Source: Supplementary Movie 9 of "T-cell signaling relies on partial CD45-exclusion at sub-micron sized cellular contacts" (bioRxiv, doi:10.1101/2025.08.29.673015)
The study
The authors film human primary CD8+ T cells meeting living tumour cells (U-2 OS osteosarcoma monolayers) to study the early contacts between them and how T-cell signalling begins. Most of their movies use an engineered bispecific protein (ImmTAC) as a stand-in for the natural T-cell receptor (TCR) ligand.

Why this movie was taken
It is the comparison with a conventional ligand. The T cells express the 1G4 TCR, HaloTagged on its β-chain (JF646 dye). The U-2 OS cells express ICAM-1, an integrin ligand, and present the 9V peptide of NY-ESO-1 on HLA-A2, which 1G4 recognises. They also carry CD58-HaloTag (JF549 dye); CD58 binds CD2 on T cells, and its local accumulation is used as the contact marker. Panels, left to right: CD58 (grey), 1G4β (grey), overlay (CD58 cyan, 1G4β red), brightfield. Epifluorescence widefield, maximum-intensity projection of 17 planes 200 nm apart, about 20 s between frames; printed clock 00:00 to 05:00 (taken as min:s). Scale bar 5 µm.

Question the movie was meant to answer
How are CD58 and the TCR distributed over time where a T cell meets a target presenting a conventional TCR ligand?

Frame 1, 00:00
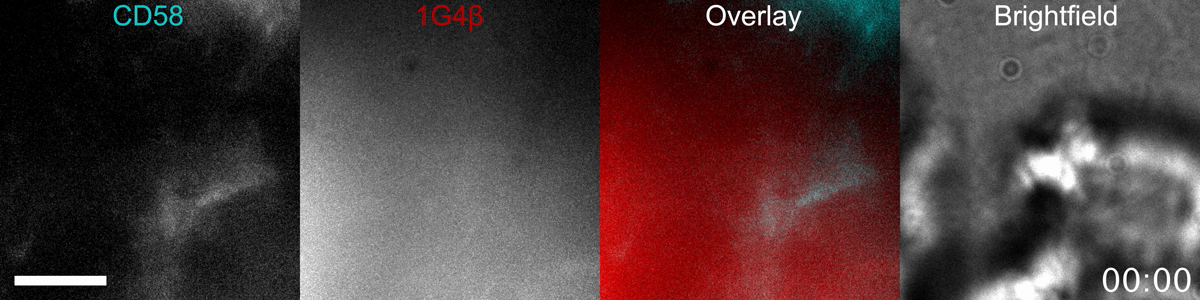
A CD8+ T cell samples the surface of a U-2 OS tumour cell for peptide. Its 1G4 TCR binds 9V on HLA-A2 and, having no kinase of its own, relies on Lck to phosphorylate the associated CD3 chains. Binding spans only about 14 nm between membranes, so the T cell must first bring its surface close, past a tall glycocalyx and large molecules such as CD45. CD2 binding to CD58 spans a similar gap; it helps hold the membranes at that distance and excludes CD45, while LFA-1 on ICAM-1 adds adhesion. Mobile CD58 gathers where CD2 captures it, so its local enrichment marks close contact. The experiment asks whether TCR gathers at the same places when the ligand is conventional pMHC.

At this moment no close contact is recognisable. CD58 lies dimly over the tumour cell surface and is stronger along one streak, which is probably a membrane fold or cell margin seen partly edge-on, since no TCR structure matches it. 1G4β gives only a smooth haze that fades across the field, with no cell outline or clusters, so the labelled T cell is probably nearby but above the imaged planes. Brightfield shows rounded, refractile cell borders but cannot by itself establish which belong to a T cell.

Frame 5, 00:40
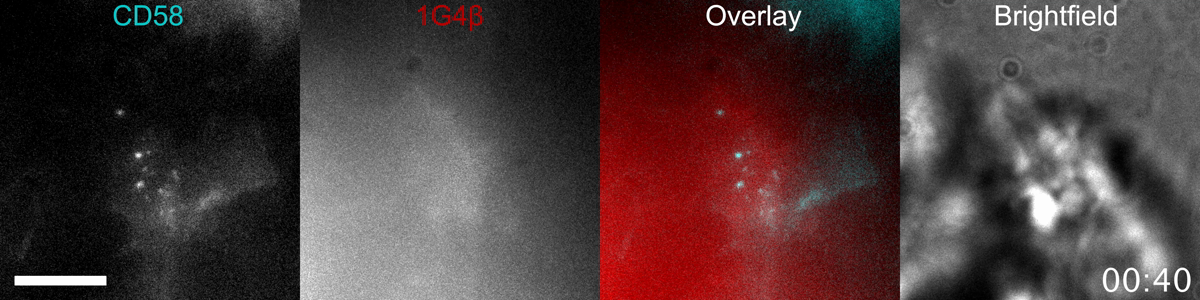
The T cell has now made its first close contacts, and they are separate submicrometre points rather than one broad zone. At 00:20 a single CD58 spot appears at the edge of a sharp-sided 1G4β patch about 2 by 5 µm, so the first T-cell membrane and the first contact come into view together. By 00:40 several sharp spots, with fainter ones nearby, are scattered over about 5 µm, while the older CD58 streak stays in place, as expected of a tumour-cell feature. Probably the tips of actin-driven protrusions such as microvilli push through the glycocalyx, and CD2 there traps diffusing CD58; for so few molecules in so small an area, seconds would suffice.

By 00:40 the 1G4β patch has broadened into a diffuse area with a definable edge around these spots, matching the ruffled, advancing front in brightfield, so this front probably belongs to the T cell. The receptor has come near the target but shows no matching clusters, although the strong haze could hide weak ones. CD2–CD58 capture is therefore visible before TCR gathering, and nothing here reports signalling.

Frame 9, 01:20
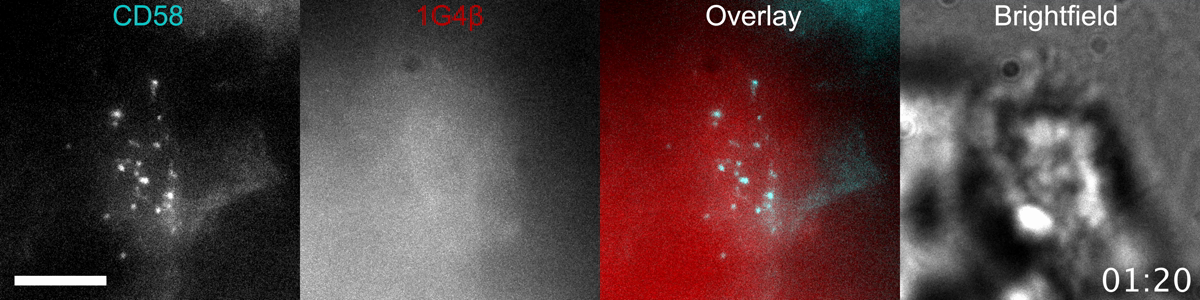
The T cell is multiplying its close contacts instead of widening the first ones. CD58 spots rise from a few sharp points to roughly fifteen to twenty, already more numerous by 01:00, and now span about 9 µm, including places beyond the original group. Most stay submicrometre and separate. The upper contact present at 00:40 apparently persists and brightens, as expected if CD2 keeps capturing CD58 diffusing in from the surrounding tumour membrane. Others cannot be matched confidently across 20 s, so some may move or turn over.

Brightfield shows the T cell's probable front reshaping, and the hazy 1G4β edge shifts outward and softens. Actin-driven spreading is probably bringing more protrusion tips against the target, with glycocalyx still keeping the membrane between them apart.

1G4β still forms no clusters at the CD58 spots. Peptide–HLA may be holding too few receptors to stand out from this out-of-focus haze, so absence of visible clusters does not mean absence of binding.

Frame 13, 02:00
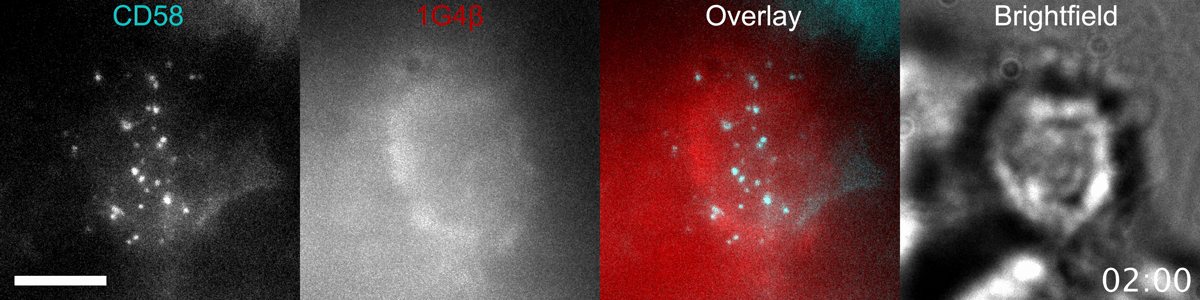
The T cell has brought its body down onto the tumour surface and is probing it across its whole underside. 1G4β, at 01:20 still a hazy patch with only a soft edge, resolves into a partial arc by 01:40 and a nearly closed rim about 7–9 µm across by 02:00, matching the now rounder cell in brightfield. This supports assigning that cell to the contacts. The rim is probably plasma membrane seen edge-on or folded, rather than TCR held by peptide–HLA, because its brightest stretch has no matching CD58 enrichment; in the same study's movie without a TCR ligand, surface CD45 draws a similar rim.

CD58 spots, now about 25, lie mostly inside the rim, with new ones toward and slightly beyond its upper and left edges. They remain separate and submicrometre, so CD2 is still being engaged at many small sites, probably protrusion tips. One large early contact dims, suggesting that individual contacts weaken or turn over.

1G4β still shows no clusters at these spots. The clearer background beneath the cell makes strong TCR accumulation less likely, though weak binding could remain hidden.

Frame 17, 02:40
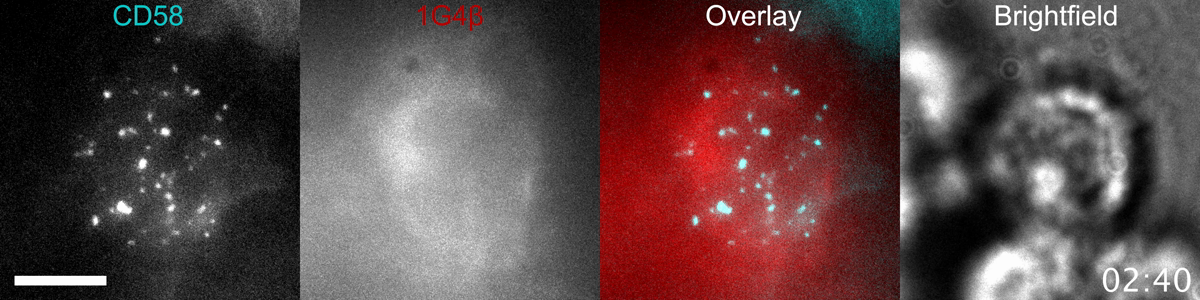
The T cell is extending its contact across the far side of its footprint and strengthening some existing sites. CD58 spots were concentrated in the central and left part of the footprint at 02:00. By 02:40 they also dot its right side, where the 1G4β rim brightens, so new contacts appear as the cell edge settles there. The lower-left group of small spots becomes one irregular, brighter patch, about 1 µm long. CD2 probably captures more CD58 there while neighbouring contacts merge, although most sites stay small and separate.

The tumour cell's CD58 streak, which lies along the margin of its CD58-bearing surface, fades and blurs outward by about 0.3 µm as spots appear near its inner end. The T cell may be pressing this margin flat, or contacts may be drawing CD58 from it; bleaching is unlikely, because CD58 elsewhere on the tumour cells does not dim.

1G4β remains diffuse even at the brightest CD58 patch, and the bright stretch of its left arc follows no CD58 pattern. Averaged over all contacts, 1G4β exceeds its surroundings by less than 1%, so contact growth does not visibly concentrate TCR, although the haze dilutes any small enrichment.

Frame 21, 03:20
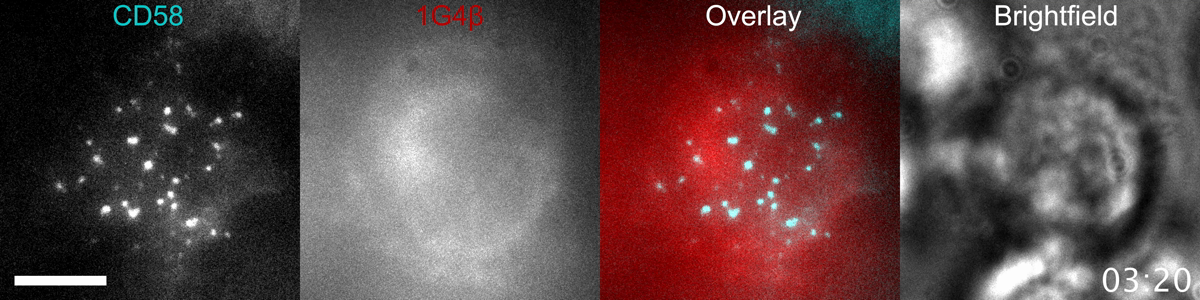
The T cell is widening its footprint while exchanging contacts, holding roughly forty at a time. CD58 spots spread from about 8 to nearly 10 µm across, with new ones beyond the left 1G4β arc and near the right edge by 03:00. 1G4β now also shows a fainter outer outline about 2.5 µm beyond the left arc, and the outermost left CD58 spot lies at this margin. The bright rim therefore probably marks the thick cell body, while a thin sheet, probably an actin-driven lamella, spreads around it. The bright rim also expands to the right, and the cell's refractile edge weakens in brightfield, as expected if the cell flattens.

Spots come and go without changing the total much. A central spot stays nearly in place, and a neighbouring pair becomes a single spot. Contacts holding enough CD2–CD58 bonds may survive longer; on model bilayers, contacts with more CD58 persist longer (PMC10036606). Yet the large lower-left patch shrinks and an adjacent spot separates, so its earlier merging was not lasting. No overall inward flow toward a central cluster is evident.

1G4β still shows no clusters at even the long-lived CD58 contacts. Contact lifetime alone therefore does not produce visible TCR accumulation here, although sparse receptor binding would remain undetected.

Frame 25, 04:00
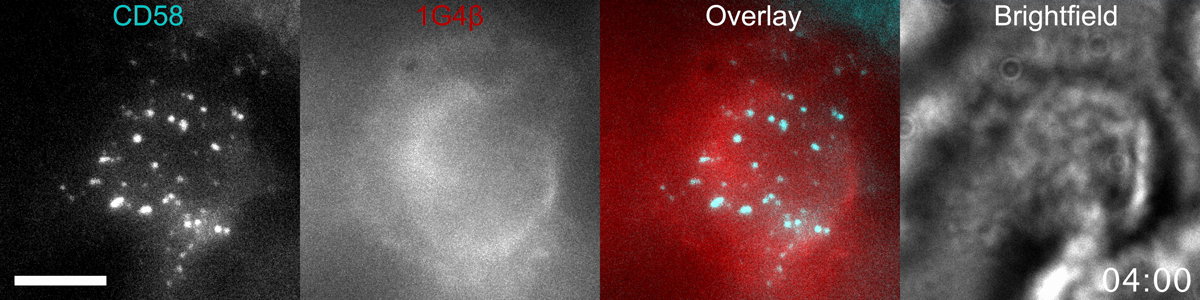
The T cell is still reaching outward with new contacts while some established ones shift beneath its body. By 03:40 faint CD58 spots appear beyond the upper-right 1G4β rim and more follow by 04:00, while a short chain extends past its lower edge. The upper-right outposts lie within the fainter outer 1G4β outline, which becomes clearer as surrounding haze drops, and brightfield shows a flat, granular surface beyond the refractile body at the lower left. The T cell is therefore probably sampling through a broad, thin lamella, with the bright rim outlining only its thicker body.

The two bright lower-left contacts move about 0.6–0.9 µm toward the interior over 40 s and the outer one enlarges, whereas right-side contacts barely move. The left 1G4β arc moves inward by a similar distance, but the outer left margin stays within about 0.3 µm. A rigid shift of the whole cell therefore fits poorly; actin retrograde flow or contraction behind an anchored margin could drag CD2–CD58 bonds this way. The central contact persists but dims, and the lower-right patch breaks into smaller spots, so strength and lifetime vary between sites.

1G4β sharpens along the right rim, where brightfield also shows a crisp edge, but CD58 does not follow. That is probably edge-on membrane; TCR still forms no visible clusters at contacts.

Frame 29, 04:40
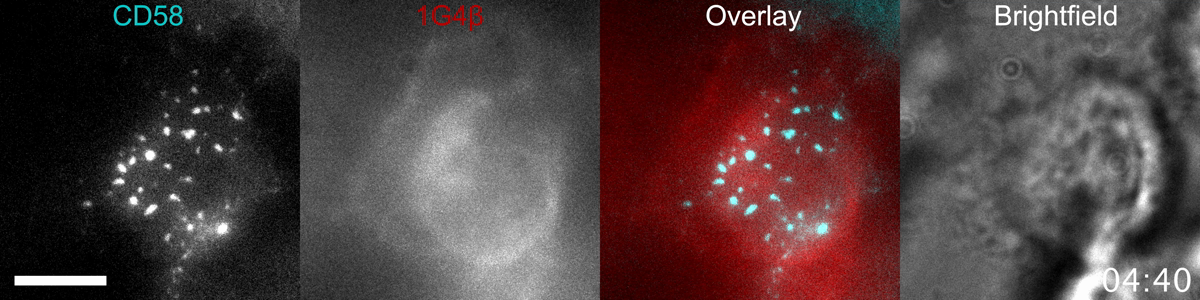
The T cell is drawing the left side of its body inward, carrying its contacts, while its outer left margin stays anchored. Left-side CD58 spots move about 1–1.5 µm inward over 40 s, several upper-left ones about 1.2 µm and a central one about 0.7 µm, while the upper-right contacts shift by 0.3 µm or less. The left 1G4β arc moves in with them by roughly 0.8 µm. The fainter outer 1G4β outline does not follow: its left tip barely moves, and only the margin above it straightens inward, by about 0.7 µm. Retraction of the cell edge alone therefore does not explain the contact movement. Actomyosin contraction or centripetal actin flow behind the anchored margin probably pulls CD2, dragging bound CD58 through the tumour membrane, although nothing here labels actin or myosin.

Neighbouring spots fuse: a lower-right pair becomes one bright contact by 04:20, and an upper pair also merges. Meanwhile most faint outposts beyond the upper-right rim fade, so that outward sampling was brief. Contacts still do not coalesce into one central zone.

1G4β gains a broad band inside its left arc, but this follows no individual CD58 spots. It is probably folded membrane or TCR inside the cell, since T cells keep a TCR pool on recycling endosomes (PMC6616304). The stronger contacts still lack visible TCR clusters.

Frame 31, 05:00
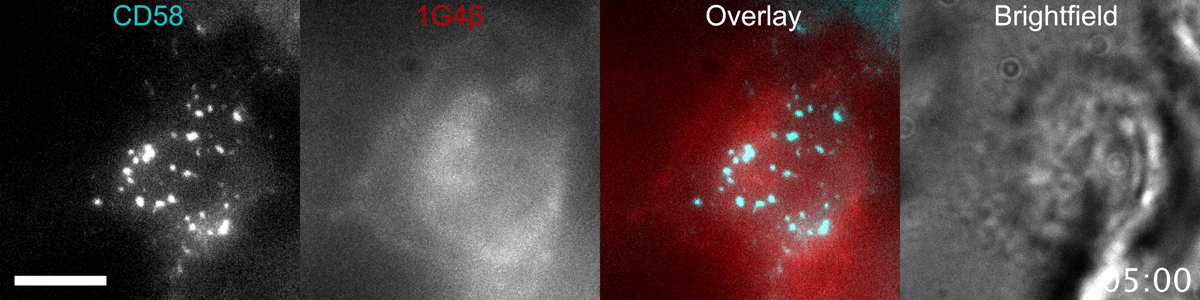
The T cell is still pulling its left-side contacts toward the cell body, where they crowd and join. The left-side CD58 outpost moves about 0.5 µm toward the body and brightens, so it stays bound while being drawn in. The upper-left contact becomes a larger, irregular cluster with its neighbours, while upper-right contacts hardly move. The outer 1G4β margin above the left tip draws in by another half micrometre, but the tip itself stays nearly in place and tapers into a thin strand pointing outward. Probably the lamella is held there by an adhesion and left as a retraction fibre, so some edge retraction now accompanies the local pulling on contacts. In contrast, the strong lower-right contact looks more divided, so fusion there was not stable.

1G4β keeps its broad inner band but gains no spots at CD58 contacts; averaged over them, it no longer differs from its surroundings. Brightfield retains the sharp right edge.

Over five minutes, the T cell therefore builds many small CD2–CD58 contacts that persist, move or merge, without a central synapse-like zone or visible TCR clustering. Abundant CD58 probably fills contacts readily, whereas scarcer, briefly bound peptide–HLA may engage too few TCRs to exceed the haze. Such sparse binding could still signal, but nothing here reports signalling.

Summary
A CD8+ T cell must bring its membrane to within about 14 nm of a tumour cell before its TCR can read peptide–HLA. CD2 binding to CD58 helps hold that gap, and mobile CD58 gathers wherever it is captured. At 00:00 no contact is recognisable. One CD58 spot appears at 00:20 beside the first patch of 1G4β, several by 00:40 and about fifteen to twenty by 01:20, so the T cell touches first at scattered submicrometre sites, probably protrusion tips passing the glycocalyx. By 02:00 its 1G4β outline resolves around most of the spots, and by 02:40 contacts reach its right side. The contacts widen to nearly 10 µm by 03:20, about forty at a time, as a fainter 1G4β outline reveals a thin lamella around the cell body; faint, brief outposts follow around 04:00. From 03:20 to 05:00 left-side contacts and the left side of the body move inward while the tip of the outer left margin stays nearly fixed, and some contacts crowd or fuse, probably under actomyosin pulling or actin flow. Contacts strengthen, split or vanish, but no single central zone forms. The movie does not report signalling.

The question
CD58 gathers early into many small, separate contacts, which brighten and rearrange but stay discrete (01:20, 02:40, 04:00 and 05:00). The TCR shows no matching accumulation: 1G4β goes from haze to a rim, a faint lamella outline and a broad inner band that follow the cell's shape rather than CD58 spots (02:40 to 05:00). Averaged over all contacts, 1G4β exceeds its surroundings by only about 1%, and by nothing detectable at the end; a 3% gain would have been measurable. The answer is clear for CD58 and partial for the TCR, because out-of-focus 1G4β in this widefield projection dilutes small enrichments, so engagement of a few receptors by 9V–HLA-A2 cannot be excluded. In the study's movie without a TCR ligand on ICAM-1-expressing targets, CD58 contacts are also numerous and separate, so scattered contacts need no TCR ligand. In its ImmTAC-accumulation movie, by contrast, the ligand gathers visibly at CD58 contacts, which coalesce into one patch by 03:40. That movie differs in ligand, label and microscope, and each is a single example, so the difference cannot be assigned to the ligand alone.

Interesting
Left-side contacts move inward while upper-right ones barely move and the outer left tip stays in place, tapering to a strand. The T cell may be polarising, with actomyosin or centripetal actin flow dragging CD2-bound CD58 behind an anchored margin. The movement is clear, the cause uncertain. Imaging F-actin and myosin while inhibiting either would test it.

By 05:00 most contacts surround a contact-poor interior. CD2 may be sorting outward, as in the peripheral CD2 "corolla" reported from preliminary evidence in synapses (PMC7295915), or membrane there may simply stand off the target. Confidence is low: one cell, five minutes. Longer imaging with labelled CD2 and a membrane-gap measurement would separate these.

The CD58 streak along the tumour cell's margin fades and the margin bulges outward as contacts form beside it. The T cell may flatten or push this margin, or contacts may draw on its CD58. Part of the fading occurs in the first 20 s, before contacts reach it, so focus or tumour-cell movement may contribute; bleaching is unlikely, because CD58 elsewhere does not dim. A general tumour-membrane dye would reveal flattening, and photobleaching or photoactivating CD58 beside contacts would test its supply.

